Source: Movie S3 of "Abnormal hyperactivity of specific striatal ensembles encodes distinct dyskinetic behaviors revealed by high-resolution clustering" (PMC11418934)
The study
The authors use a mouse model of Parkinson's disease (6-OHDA injected into one medial forebrain bundle, right hemisphere, to remove striatal dopamine) to study L-DOPA-induced involuntary movements, combining head-mounted motion sensors and video with calcium imaging of striatal spiny projection neurons (SPNs) in freely moving mice.

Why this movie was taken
It shows D1-SPN imaging aligned with the behaviour video. D1-Cre lesioned mouse; Cre-dependent GCaMP6f (brighter when calcium rises) in the dorsolateral striatum, viewed through a 1 mm GRIN lens with a one-photon microendoscope (acquired at 20 frames per second). Top panel: mouse in a 40 x 40 cm open field, wearing the head-mounted equipment. Bottom panel: calcium fluorescence, greyscale. Labels: "D1 Lesioned - Baseline" (before injection), then "D1 Lesion - L-DOPA" (6 mg/kg; recordings made 20-30 min after injection). No clock or scale bar is visible in the frames supplied; playback speed is not stated.

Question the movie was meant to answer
How do the mouse's behaviour and D1-SPN calcium activity compare between baseline and L-DOPA?

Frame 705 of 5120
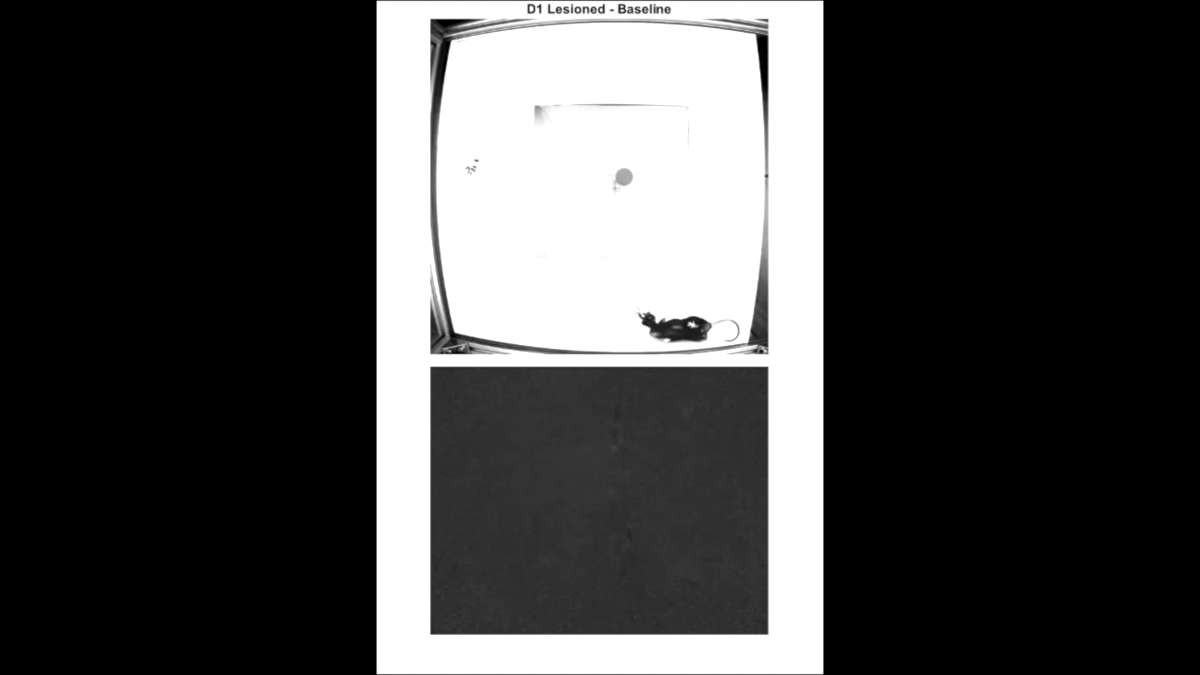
D1 spiny projection neurons (D1-SPNs) of the dorsolateral striatum form the direct pathway: they inhibit basal ganglia output nuclei and so help release movement. They sit hyperpolarised until cortical and thalamic input drives them to fire. Dopamine from the midbrain, acting on D1 receptors through Golf and cAMP, makes them more responsive to that input. In this mouse, 6-OHDA in the right medial forebrain bundle was used to remove that dopamine on one side. From other work, such D1-SPNs become underactive while their D1 signalling becomes supersensitive, so L-DOPA, converted to dopamine, can overdrive them and provoke dyskinesia. The experiment will test this by comparing behaviour and GCaMP6f calcium signals before and after the drug.

At baseline, the D1-SPN population is almost silent at this instant: the field is nearly uniform, with no clearly bright cell bodies. The faint marks along a line near its middle are more likely a vessel edge or residual tissue motion than firing. Silence fits lost dopamine drive, but SPNs fire sparsely even in intact animals, and background subtraction would hide resting cells. The mouse is stretched out alongside a wall, with no obvious severe twisting of its trunk; one frame cannot show whether it is walking or still.

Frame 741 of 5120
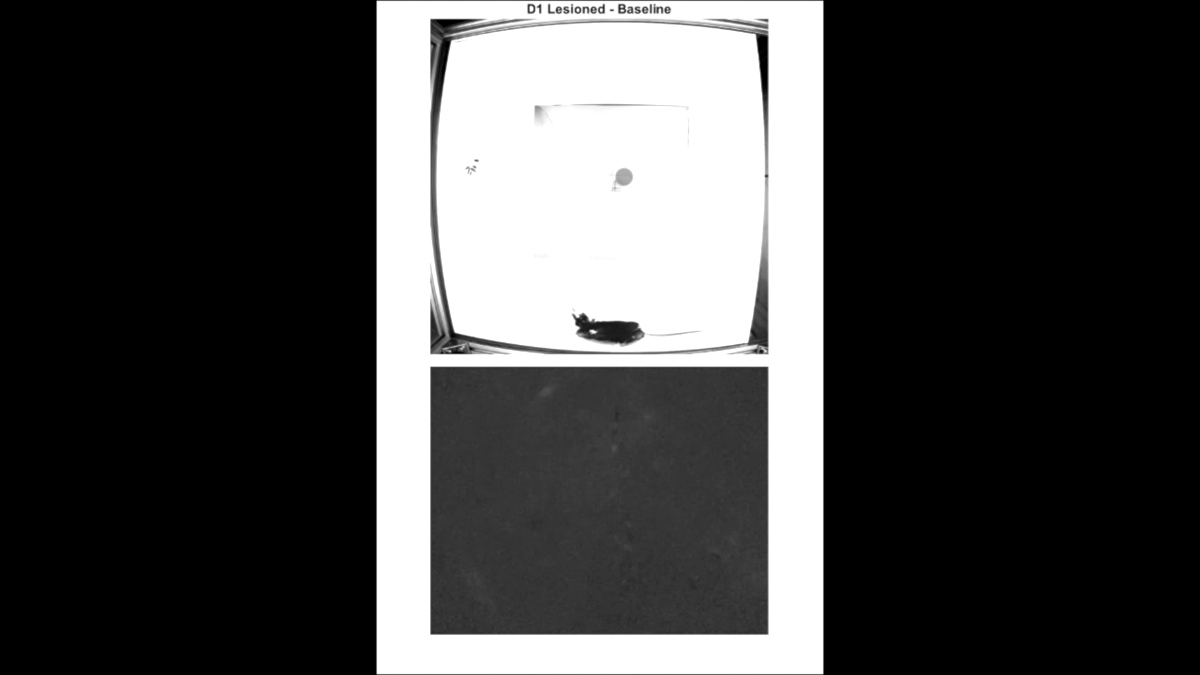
A small group of D1-SPNs probably fires briefly while the mouse walks forward along the wall. In intact mice, sparse SPN ensembles become active around movement, and here cortical and thalamic input apparently still recruits a few direct-pathway cells despite the lesion.

The mouse was already advancing when GCaMP6f fluorescence rose at about the same time in three separate places, two on one side of the field and one on the other. Two of these signals then fade almost to background, while the one near the field's edge weakens but lingers. Such a rise and decay in place fits calcium entering during a short burst and then being cleared. The central marks stay put throughout, supporting a fixed structure there. The diffuse, elongated signals could be out-of-focus cells or neuropil, so they do not give a cell count.

The mouse covers roughly a body length with its trunk fairly straight and keeps up its pace, about 15 cm/s, to the end. The burst therefore starts and fades within steady walking, and one bout cannot link these cells to it.

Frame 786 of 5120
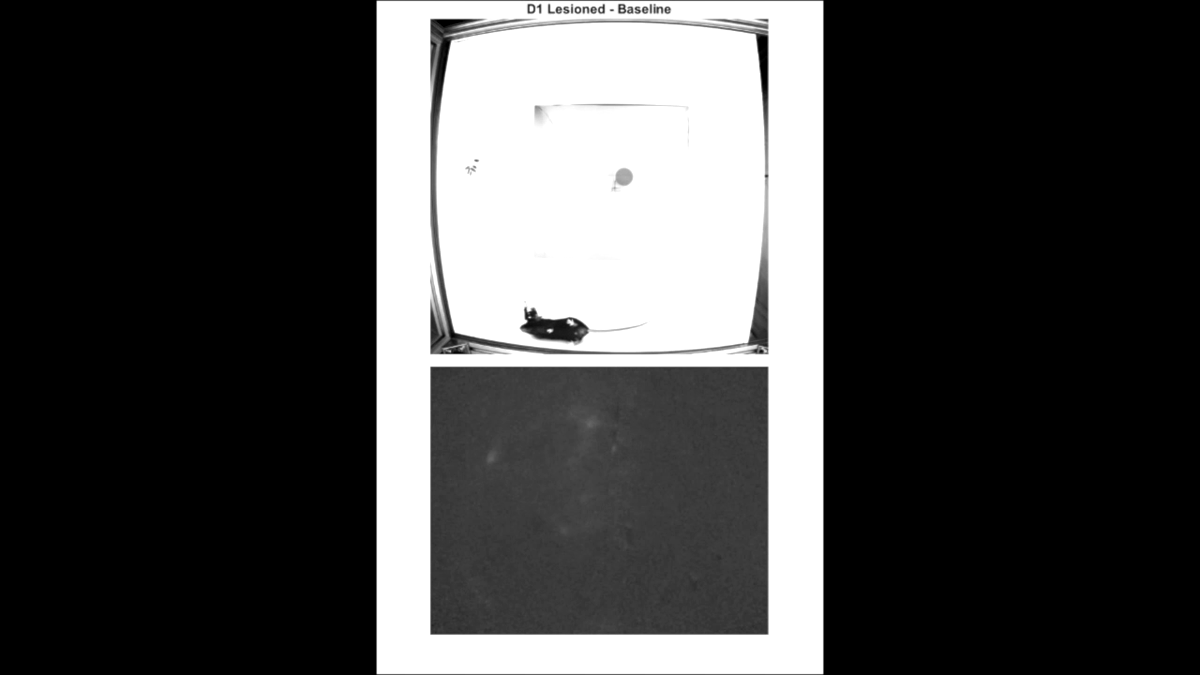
Different D1-SPNs probably fire in turn, so direct-pathway activity comes as brief, local bursts rather than one fixed group switching on. A site just beyond the central line, not among the first three, brightens while the mouse walks. It then goes dark, as does the lingering signal near the field's edge, and the population falls nearly silent even as the mouse still advances. At the end, GCaMP6f rises in new places on the other side of the line: a compact spot, a brighter patch and surrounding haze. The haze could be out-of-focus SPNs or neuropil sharing input.

This new burst appears after the mouse has slowed to less than half its earlier pace, its trunk still fairly straight, so activity does not simply track walking speed. Head or posture changes could matter, but these frames cannot tell. Marks along the central line strengthen and weaken together in place, which fits slight tissue motion around a vessel better than firing.

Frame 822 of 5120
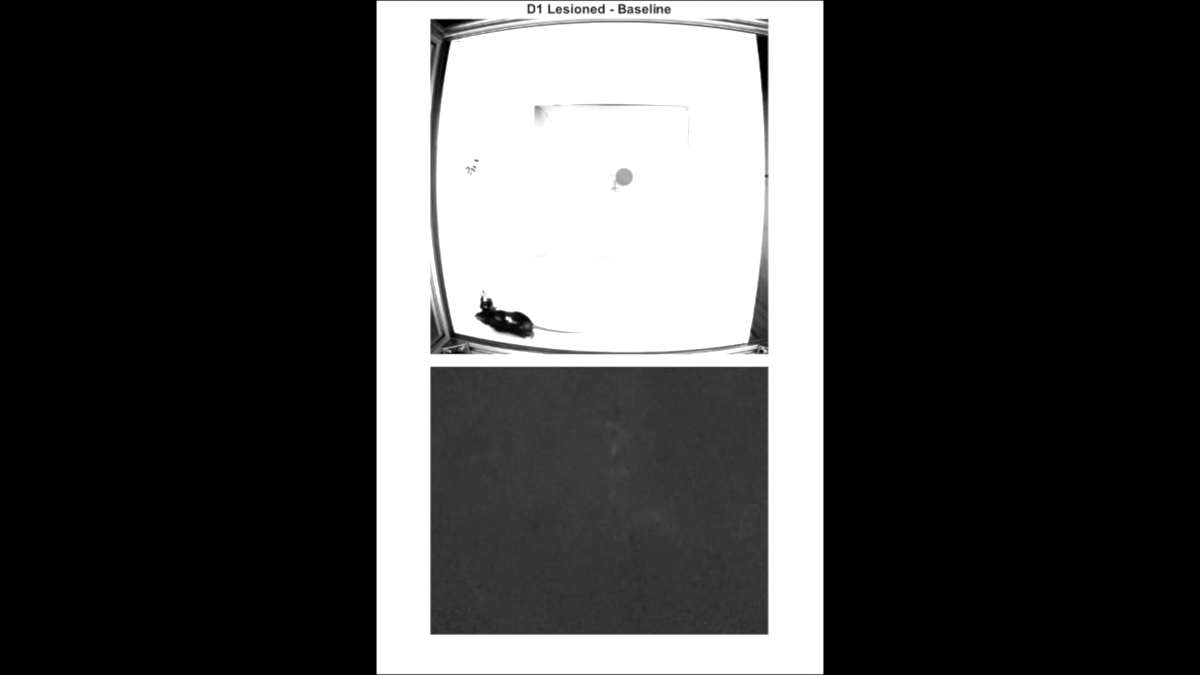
The D1-SPN burst dies away and the direct-pathway population returns to near silence, probably because input to those cells ended and they pumped their calcium back out. The compact spot fades first. The brighter patch lasts slightly longer and separates into two small spots, suggesting at least two neighbouring sources, before fading too. A third, fainter spot is also lost. This staggered decline fits cells that stopped firing at slightly different times, though differences in calcium load could do the same.

As they fade, one weak, diffuse signal appears across the central line and lingers to the end, perhaps a deeper SPN or neuropil.

Meanwhile the mouse keeps advancing, by less than a body length, and angles its body away from the wall as it nears the corner. The paws show under the trunk, so the camera looks up through the floor and left and right are swapped. Unless the image was flipped, this bend is to the mouse's left, away from the lesioned side. The corner demands it, so it says nothing about bias. Near silence during continued movement again argues against a simple link between this activity and walking.

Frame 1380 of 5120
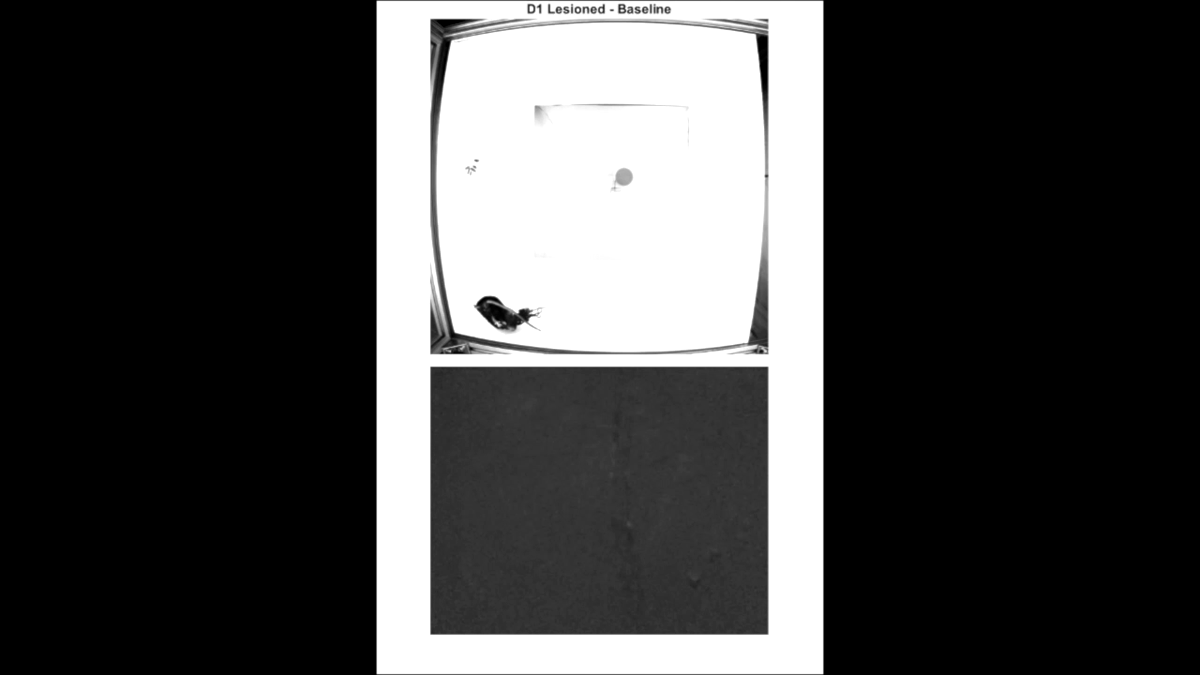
The lesioned mouse waits, then makes a slow, tight turn in the corner while its D1-SPNs stay mostly quiet, as expected of a direct pathway with little dopamine drive. It stays almost motionless at the wall for nearly five seconds, swings to face along the adjoining wall, becomes compact, perhaps rearing or grooming, and curls back the way it came. Seen from below, this half turn is to the mouse's left, away from the lesioned side, unless the image was flipped. The corner explains the start, but the mouse kept turning although the way along the wall looked open. It therefore gives no support to the ipsilateral bias known from unilateral lesions.

GCaMP6f rises in two compact spots early in the pause. Later, as the mouse is compact before curling back, a small burst lights several spots on one side of the central line and a brighter patch at it, lasting well under a second. A single site beyond the line follows during the tight curl. Different cells probably fire briefly at each moment, two of which involve little displacement of the body. The central line brightens and darkens on its own, favouring vessel or tissue motion over firing.

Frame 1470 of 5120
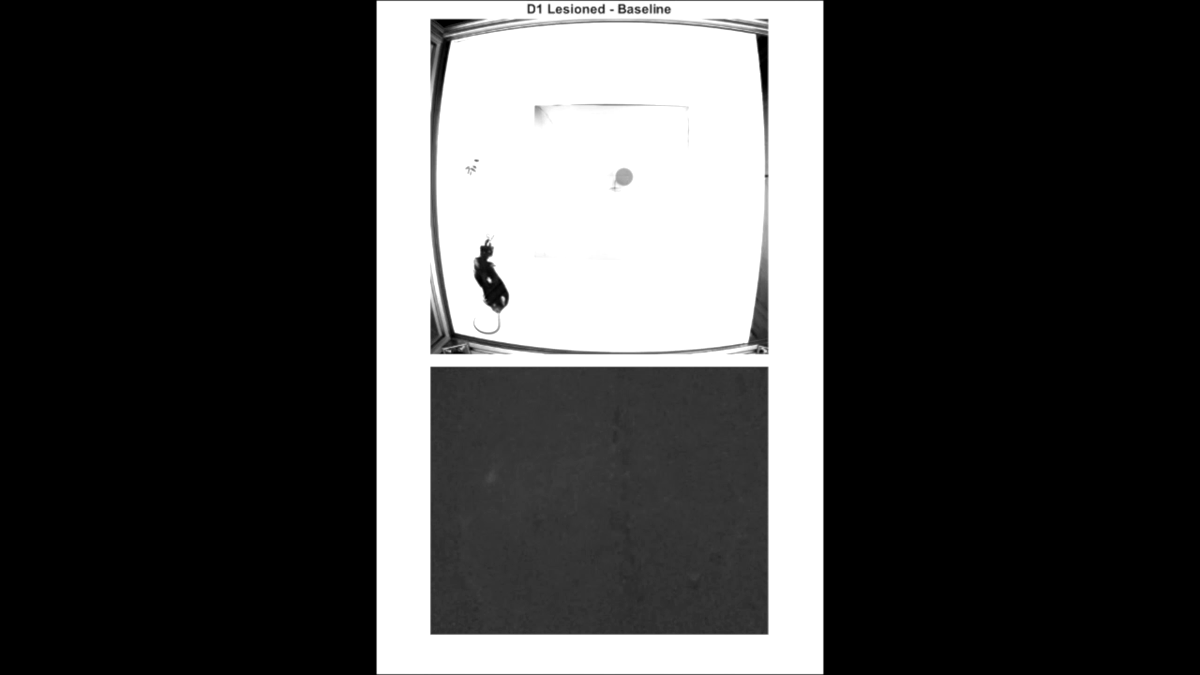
The lesioned mouse now turns back toward its lesioned side, with little D1-SPN activity detected in the field. From its curled position it pivots around its hindquarters, before stepping forward along the adjoining wall. Seen from below, the pivot is to its right (if the image was not flipped), so it undoes part of the leftward turn. With one turn each way, no bias can be read from this corner.

One site, far from the central line, brightens only after most of the pivot, then fades in place as the mouse straightens and moves off. That fits a brief calcium rise in a single D1-SPN, or a few close together, driven by remaining cortical or thalamic input. In other work, direct-pathway cells favour movements away from their own hemisphere. If this is the lesioned striatum, weak recruitment during a turn toward that side would be expected with or without the lesion, so the quiet field is not evidence of lost drive. Changes along the central line do not match this site in place or time, so tissue motion remains the likelier cause there.

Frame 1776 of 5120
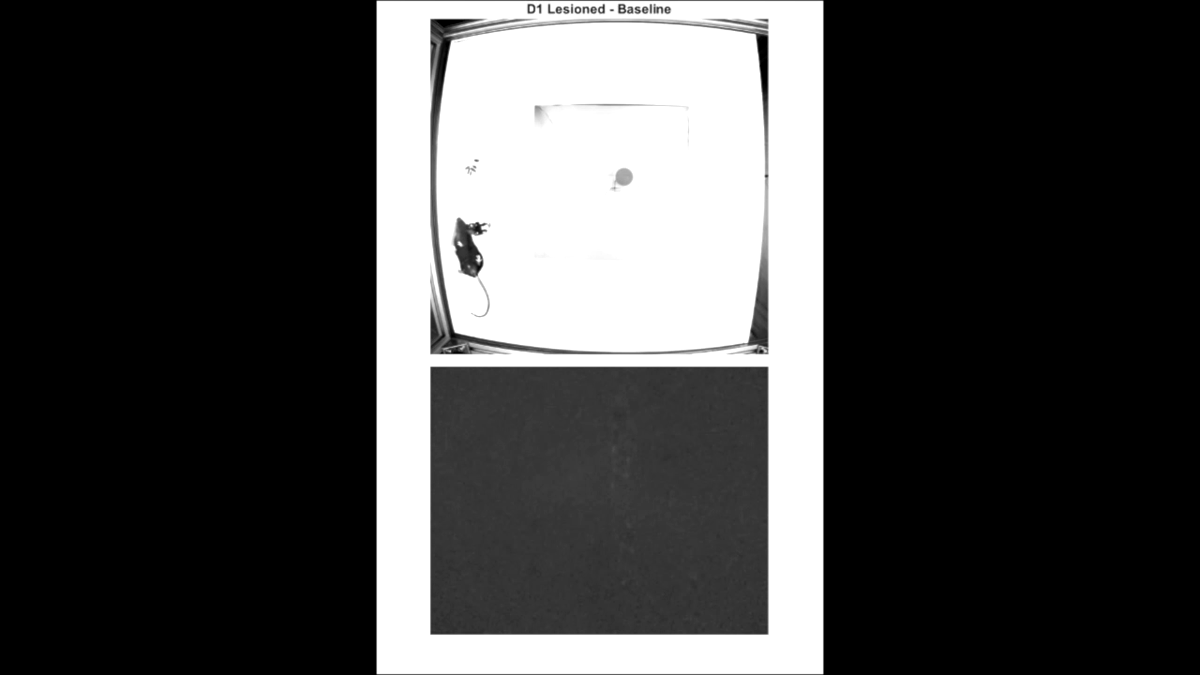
The lesioned mouse stops moving, and its D1-SPNs fall almost silent. It halts, takes one short step, and then stays in place beside the wall for about three seconds. The snout keeps pointing along the wall, or slightly toward it, while the head-mounted equipment leans out over the arena. Tall equipment seen from below through a wide lens projects toward the arena centre, so this is a level or slightly rolled head, perhaps sniffing the wall, and not a sharp bend of the neck. No postural asymmetry toward the lesioned side is visible.

The isolated D1-SPN signal is gone before the halt. Around the short step, a thin streak beside the central line and then a faint spot flash briefly, perhaps a process and a cell, but nothing lasts. The long halt therefore recruits few detectable direct-pathway cells in this field. The central line brightens and dims slowly without the patches' rapid rise and decay. A slow shift of tissue or a change in vessel filling is likelier than firing, so fast movement is not required.

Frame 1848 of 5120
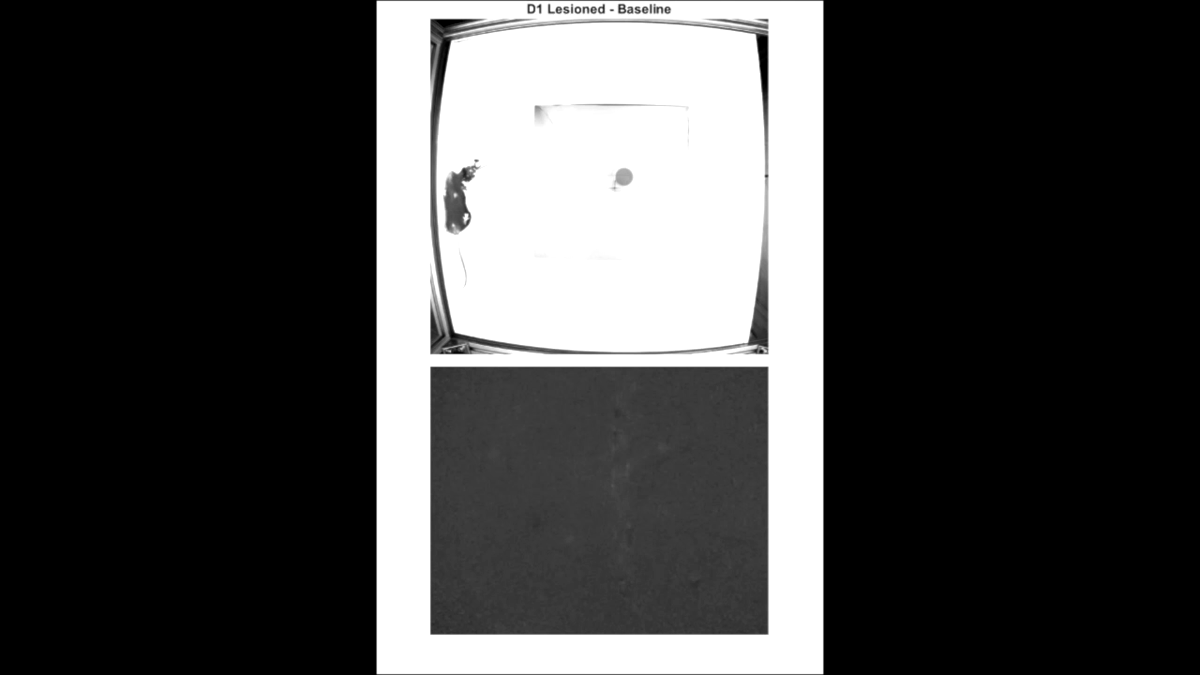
The D1-SPNs probably fire a brief, staggered burst as the mouse shifts its head and prepares to walk. Within about 0.3 s the head-mounted equipment swings from over the arena to lie straight ahead of the body and covers the snout, while the hindquarters stay in place. The head has probably dipped or rolled; a sideways swing is not clear from below. GCaMP6f is then raised in diffuse patches near both edges of the field; as these weaken, another patch appears beside the central line. All are nearly gone as the mouse starts forward, and the population stays almost silent for most of an advance of less than a body length. Only a few faint spots show at the end.

Residual cortical or thalamic input could recruit these cells for the head movement or for starting to walk; one episode cannot separate these, and a quick head movement could also shift the tissue. The central line darkens and rebrightens independently of the patches, consistent with tissue or vessel effects.

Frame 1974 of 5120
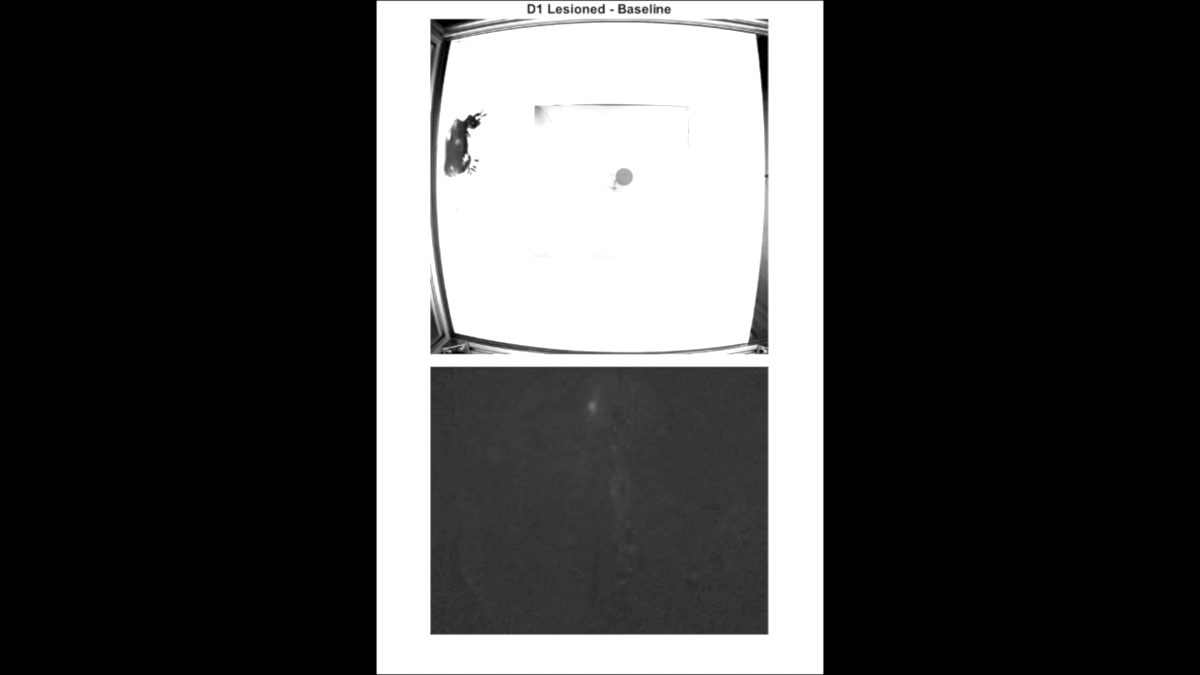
The D1-SPNs stay nearly silent while the mouse pauses, then probably fire briefly as it moves off again. After a short advance the mouse halts beside the wall, its snout still pointing forward and only its head-mounted equipment leaning out over the arena, with no distinct GCaMP6f signal. As the equipment swings forward and the trunk advances, a faint diffuse patch rises near the field's edge. That patch is then gone, and a compact, brighter spot with surrounding haze appears beside the central line, fitting one D1-SPN or a few close together, plus out-of-focus cells or neuropil.

The same order accompanied the last departure from a pause, so cortical or thalamic input may recruit direct-pathway cells at this transition. Two episodes could still be chance, and head movement and stepping again coincide. The sideways equipment recurs whenever the mouse stands at this wall, which fits the viewing angle and gives no support to an ipsilateral bias. The central line brightens during walking as well as at rest, so any link between that line and head posture looks unreliable.

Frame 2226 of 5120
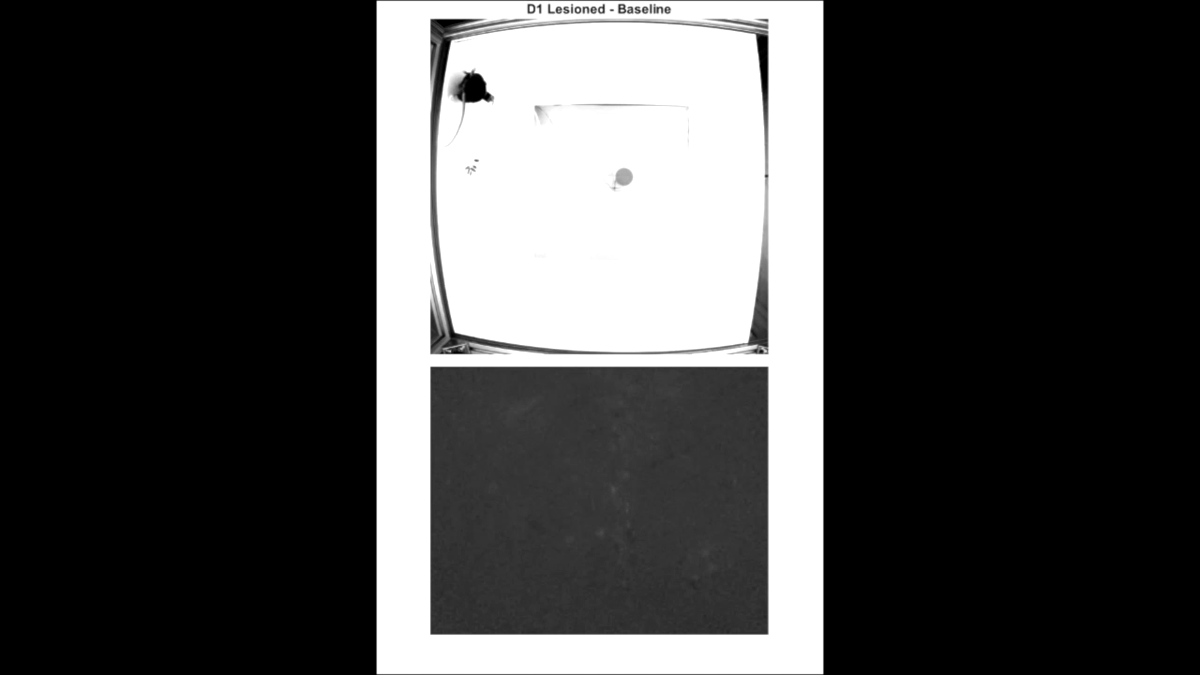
The D1-SPNs produce their broadest burst of this baseline so far, probably because cortical and thalamic input still recruits scattered direct-pathway cells despite the lesion. The previous spot is gone as the mouse walks into the corner, and the population stays nearly silent while it stands there. GCaMP6f then brightens in a compact source with radiating branches, resembling an SPN whose calcium has risen in its dendrites as well as its soma. As the trunk swings round to lie along the adjoining wall, a dozen or more separate sites on both sides of the central line join it within about a quarter of a second, while that first source is still lit. The burst then narrows over about half a second to a few compact sites, most of them already part of it, before only faint traces remain.

Seen from below, the turn is to the mouse's left, away from the lesioned side, if the image was not flipped. In other work direct-pathway cells favour turns away from their own hemisphere, so the match is suggestive, but the corner itself demands this turn. The mouse ends compact, perhaps rearing or grooming. The branched source sits beside the central line, so my vessel-or-motion reading cannot cover every signal there.

